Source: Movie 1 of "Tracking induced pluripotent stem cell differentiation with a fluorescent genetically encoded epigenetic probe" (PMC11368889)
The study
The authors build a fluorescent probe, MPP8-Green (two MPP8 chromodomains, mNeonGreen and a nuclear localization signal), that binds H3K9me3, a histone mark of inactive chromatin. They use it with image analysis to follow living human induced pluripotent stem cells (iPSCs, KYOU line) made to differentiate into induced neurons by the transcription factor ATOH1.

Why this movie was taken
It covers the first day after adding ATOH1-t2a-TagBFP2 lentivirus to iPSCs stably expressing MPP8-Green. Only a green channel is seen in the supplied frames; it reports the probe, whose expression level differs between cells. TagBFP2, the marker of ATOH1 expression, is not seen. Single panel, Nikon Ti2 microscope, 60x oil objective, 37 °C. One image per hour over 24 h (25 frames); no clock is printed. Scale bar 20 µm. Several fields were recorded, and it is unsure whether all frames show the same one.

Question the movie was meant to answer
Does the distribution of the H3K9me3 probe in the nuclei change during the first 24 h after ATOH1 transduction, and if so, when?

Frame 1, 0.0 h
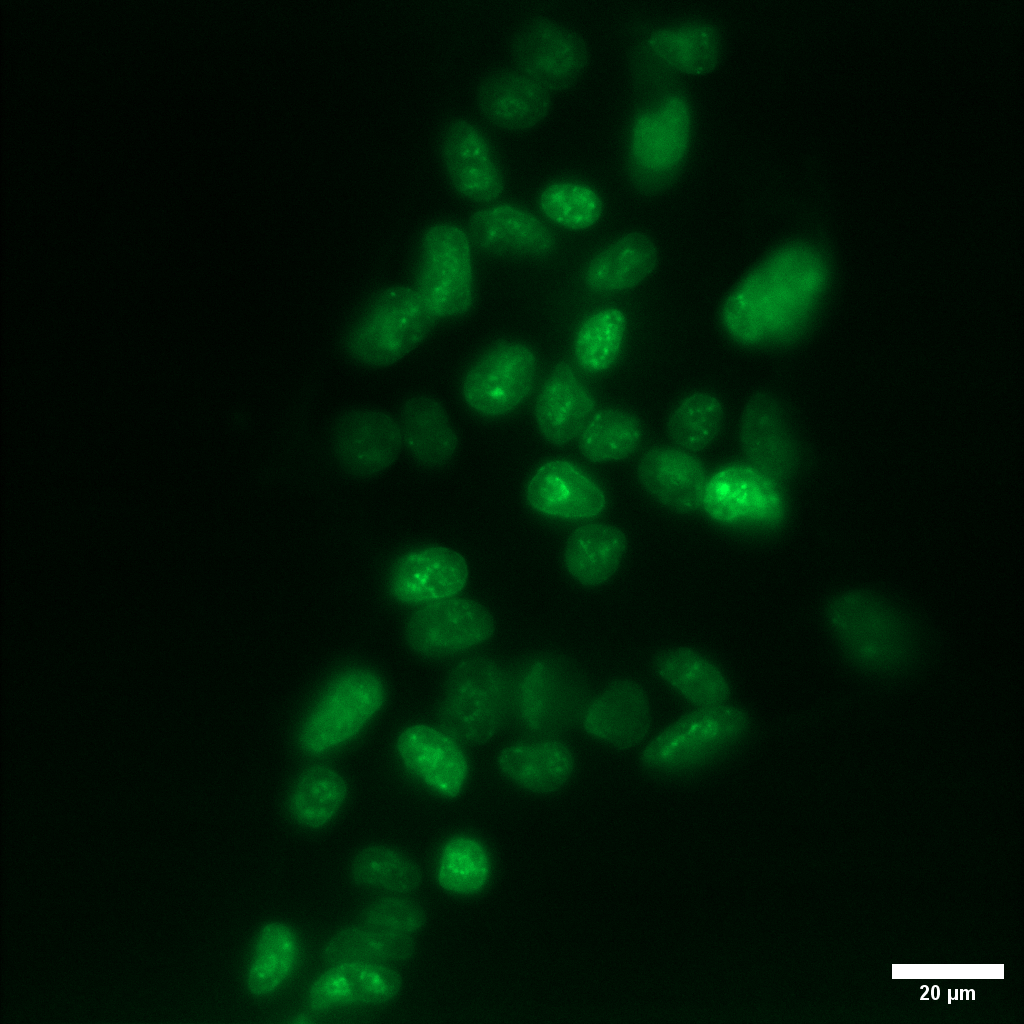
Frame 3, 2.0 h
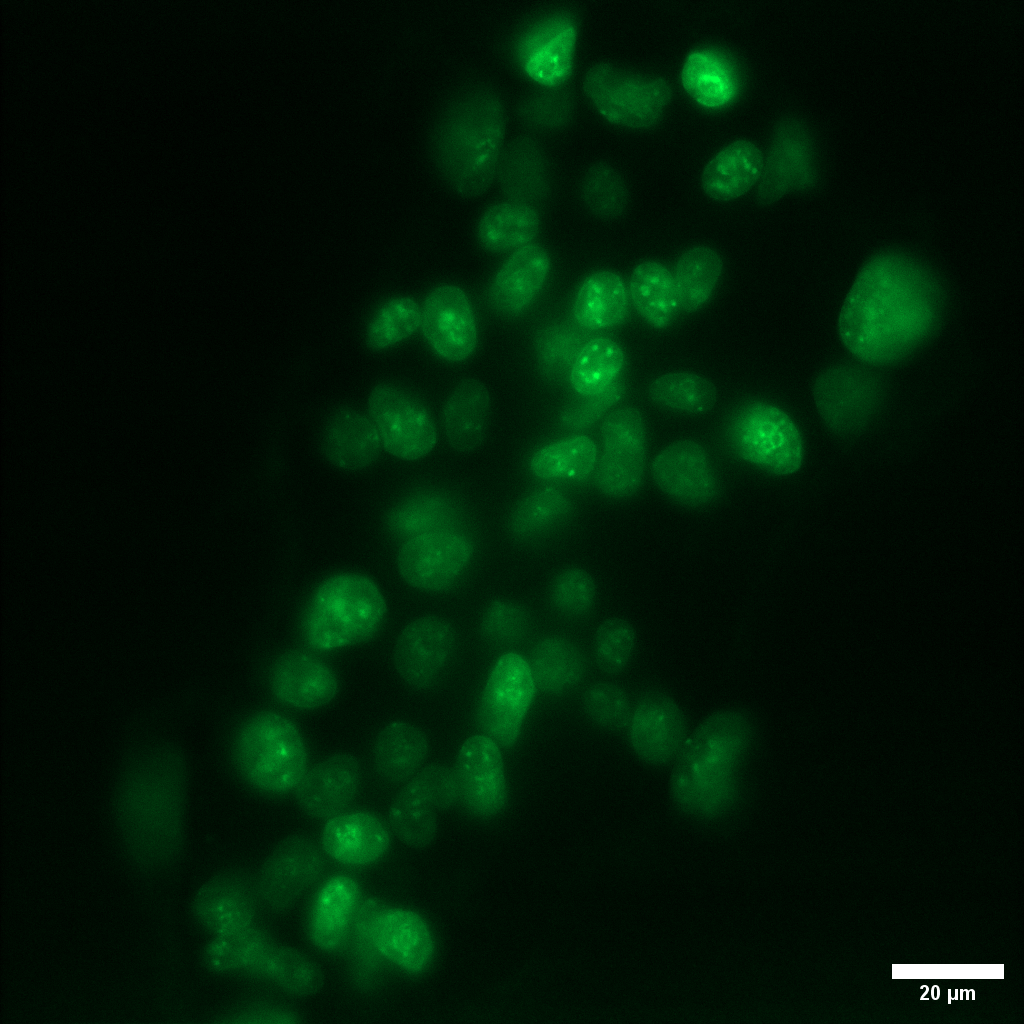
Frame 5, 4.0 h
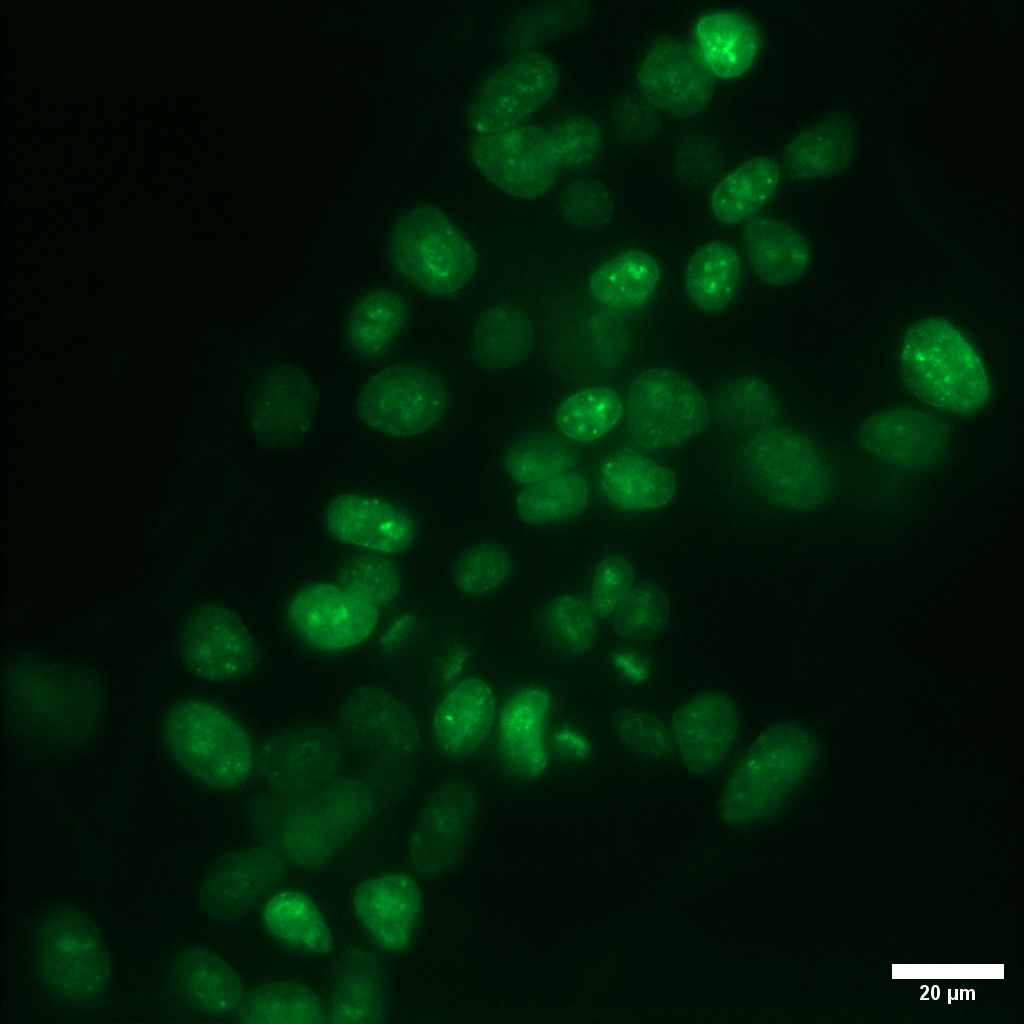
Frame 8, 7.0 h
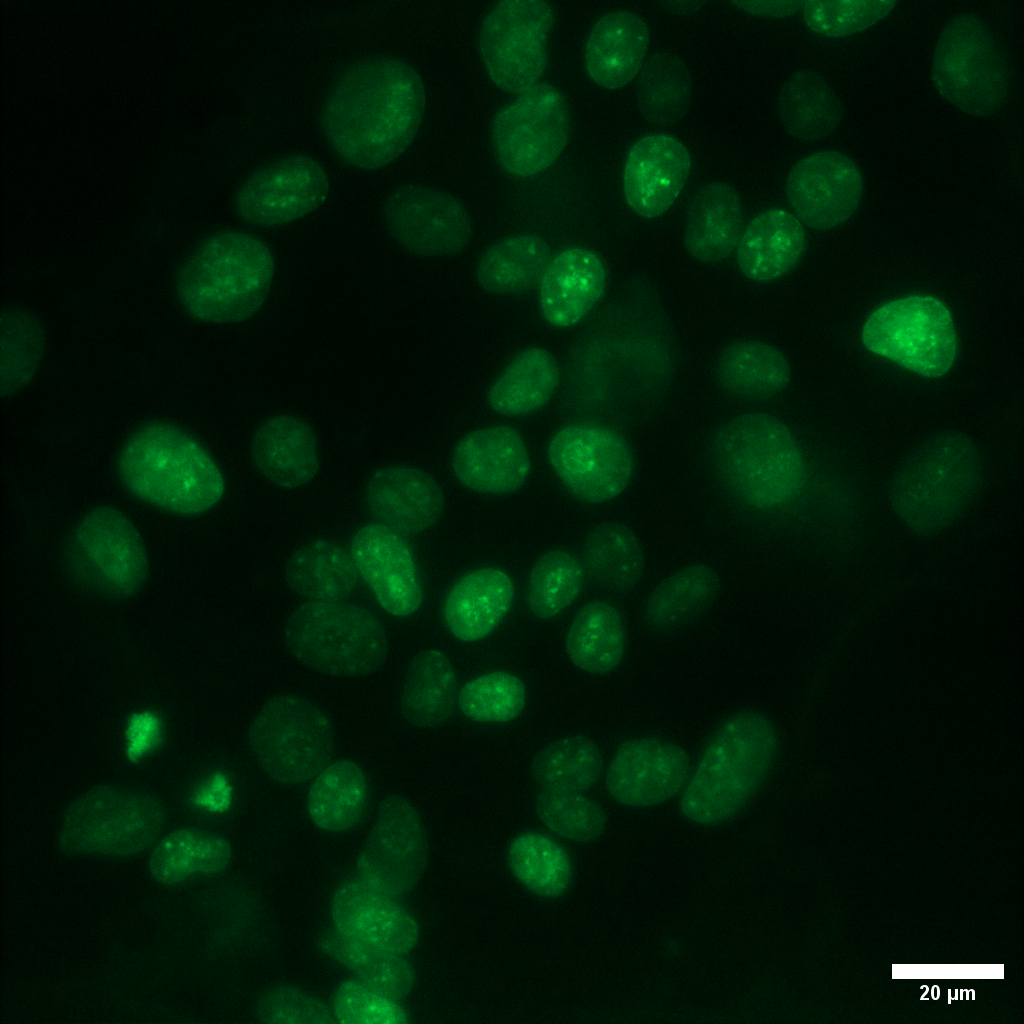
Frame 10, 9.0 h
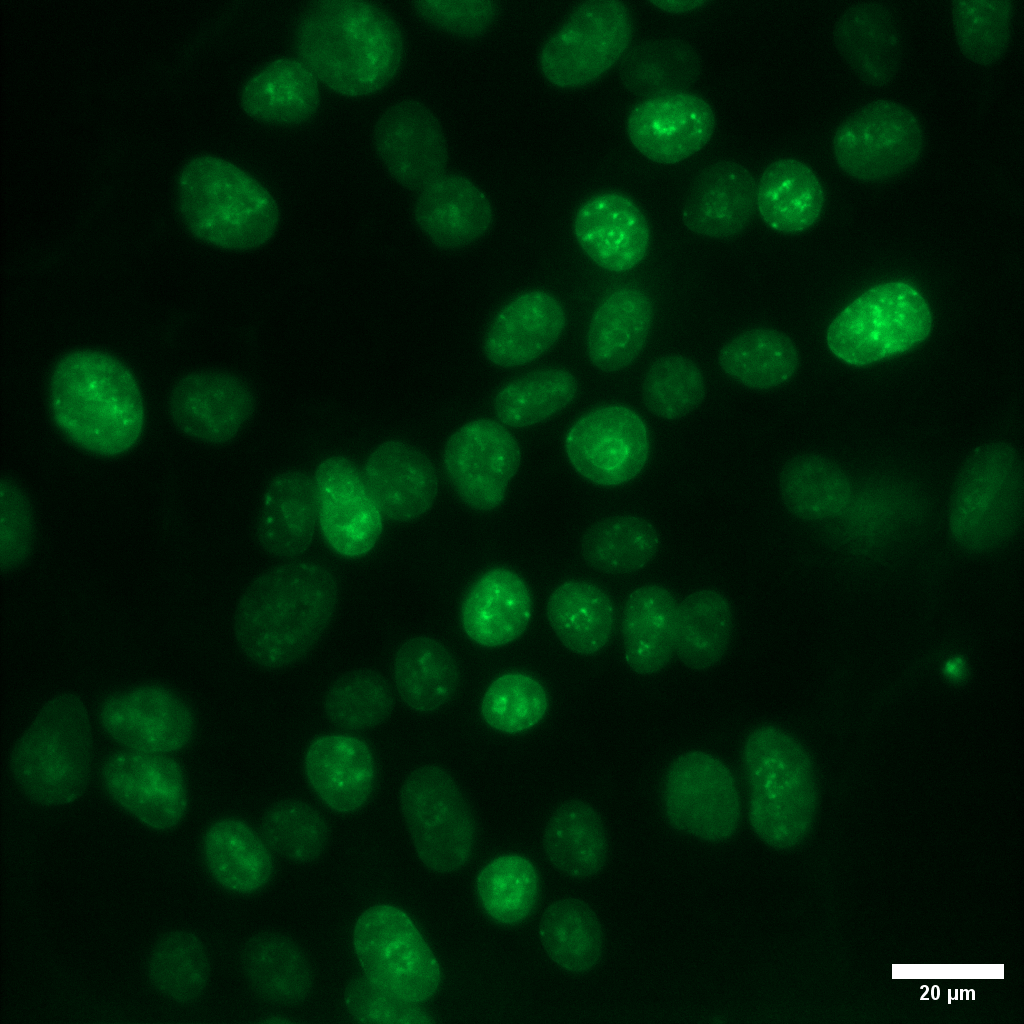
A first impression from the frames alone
Ring with a central spot, in a nucleus that also has a bright rim: nucleolar shell or envelope tunnel?. Seen: from about 6 to 18 h one nucleus holds a closed MPP8-Green ring, at times with a bright spot or second ring inside it (bullseye at 9-12 h, hook or spiral at 15 h). The same nucleus has an unusually clear peripheral rim. The rim-and-cluster nucleus of 0 h may be the same cell, which would stretch the pattern over most of one interphase, but that early link is uncertain. The ring is lost while the nucleus is still outlined at 19 h, and daughters show rings by 22 h. Known: H3K9me3 chromatin lines nucleoli, but also the nuclear envelope. Inference: my notes favoured a perinucleolar shell. A tubular envelope infolding seen end-on would also give a ring, would suit a nucleus with a strong rim, and would also go at division. A spot inside the ring is not simply explained by a plain nucleolar shell. Return of rings in both daughters would mean that an architecture particular to this cell line of descent is rebuilt after mitosis.

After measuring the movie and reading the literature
Heterochromatin ring probably outlines the nucleolus
A glowing ring with an inner spot, followed for about 12 hours in one stem-cell nucleus, is probably silent chromatin coating the nucleolus, an outline the source paper already describes; sharp rings are uncommon elsewhere and came back in both daughter cells, but one family cannot show inheritance.

No nucleolar or envelope marker was imaged, so what the ring surrounds is inferred, and its long history rests on one nucleus and one division.

Human pluripotent stem cells keep much of their H3K9me3-marked silent chromatin under the nuclear envelope and around the nucleolus. The first reader asked which of these a probe ring with an inner spot belonged to, and whether it ran in a family.

The ring is real. Followed for 13 hourly frames, it is 4.7-6 um across and nearly round in 12, but well closed in only 8; the rest are blurred or broken. A spot inside it, measured in 10 frames, wanders between centre and wall. The ring is absent at 19 h, chromosomes separate by 20 h, and both daughters have small rings at 22 h; one has three at 24 h. The supposedly special rim is not special by a crude measure.

A shell fits better than a tunnel. An open tunnel filled with probe-free cytoplasm should look dark inside. In 13 of 13 frames the interior is brighter than the nucleoplasm, 1.27-1.66 times. A simple optical model at the observed wall brightness gives at most about 0.83 for tunnels, and about 1.0-1.7 for shells. The model also goes partly against a plain reading: a nucleolus poor in probe reaches only about 1.4, so the brighter frames need a thicker shell or some chromatin inside. Its dimensions are assumed.

The family question stays open. Among shuffled crops from three hours, clear rings appeared in 6 of 108 nucleus-images outside the family, 16 with partial rings. At 22 h both daughters were ringed against 2 of 27 others. So neighbours do not match the daughters, and inheritance is not refuted. But the mother was chosen because she was ringed, and young daughters of other divisions showed clear rings in 2 of 8. Since any dividing cell rebuilds nucleoli (established knowledge), two daughters cannot separate inheritance from early-interphase appearance, probe level or focus.

The source paper already describes outlined nucleoli in these cells, and its Fig. 5 shows rings with H3K9me3 antibody. Chromatin folds inside HeLa nucleoli, and transient chromatin tunnels in drug-treated nucleoli, are precedents for the spot, which could equally be an out-of-focus patch of shell.

Verdict: a sound observation of a structure already in print. What remains is one ring's hourly history, and a weak hint that sharp shells cluster in a family. Several tracked families, with nucleolin and lamin B1, would decide.

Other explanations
1. Tubular envelope infolding, about 5%. For: H3K9me3 also lines the envelope; it too would vanish at division. Against: model and measured interior disagree in 13 of 13 frames; a 5-6 um round bore for 12 h; three rings in one daughter. Lamin not imaged, so not excluded. 
2. Family-specific sharp nucleolar shell, compatible with the main explanation, about 12%. For: 2 of 2 daughters ringed against 2 of 27 others at 22 h, and 6 of 108 overall: neighbours do NOT show clear rings as often as the daughters, so the first reader's own refutation test is not met. Against or limiting: one family, chosen because ringed; against young daughters of other divisions it is only 2 of 2 versus 2 of 8; unrelated nuclei can have equally sharp rings (f23 700,119; f12 603,321; f15 466,598). Probe level, focus and cell-cycle stage are alternative causes. 
3. PML body or other nuclear body, about 2%: 5-6 um is very large (established knowledge); not stained. 
4. Chance speckle ring or probe overload, about 3%: persistence over hours and antibody rings in a dim nucleus argue against.

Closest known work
Nearest: PMC11368889 (source, opened): same probe and cells, nucleolar outline described. Left as new: only the hourly history of 1 ring through 1 division. 
PMC13144362 (opened): HeLa nucleoli with a heterochromatin rim and intranucleolar chromatin foci that are invaginations carrying heterochromatin markers; same ring-plus-spot layout, different cell and labels. 
PMC9385865 (opened): under CX-5461, ring-like perinucleolar chromatin and dots that are cross-sections of transient chromatin tunnels in nucleoli; drug-treated HeLa/Hep3B. 
PMC11397430 (opened): H3K9me3 perinucleolar domains, HEK293T. PMC8578659 (opened): peri-nucleolar heterochromatin, mouse ES cells. Neither tracks a single nucleus in the passages read. 
PMC13278876 (opened): later MPP8-based live sensor; searched passages mention no nucleolar ring. 
PMC10571612 (abstract only): live Drosophila imaging of heterochromatin assembling around nucleoli.

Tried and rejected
My first draft said neighbours' rings refuted a family effect; the count goes against that and the claim is withdrawn. The automatic ring search gave no output at first, then proved unspecific, so prevalence rests on scoring shuffled crops by eye. p-values in a check are discarded (selected mother, repeated cells). Rim ranking gave no support for a special rim. Neighbour radial profiles: 7 of 7 usable rings also have interiors brighter than the surround, modestly; an eighth, f25 (228,420), was misplaced and is unused. The one envelope-tunnel test was a simulation, not a real control. The 0-5 h link is left unproven.

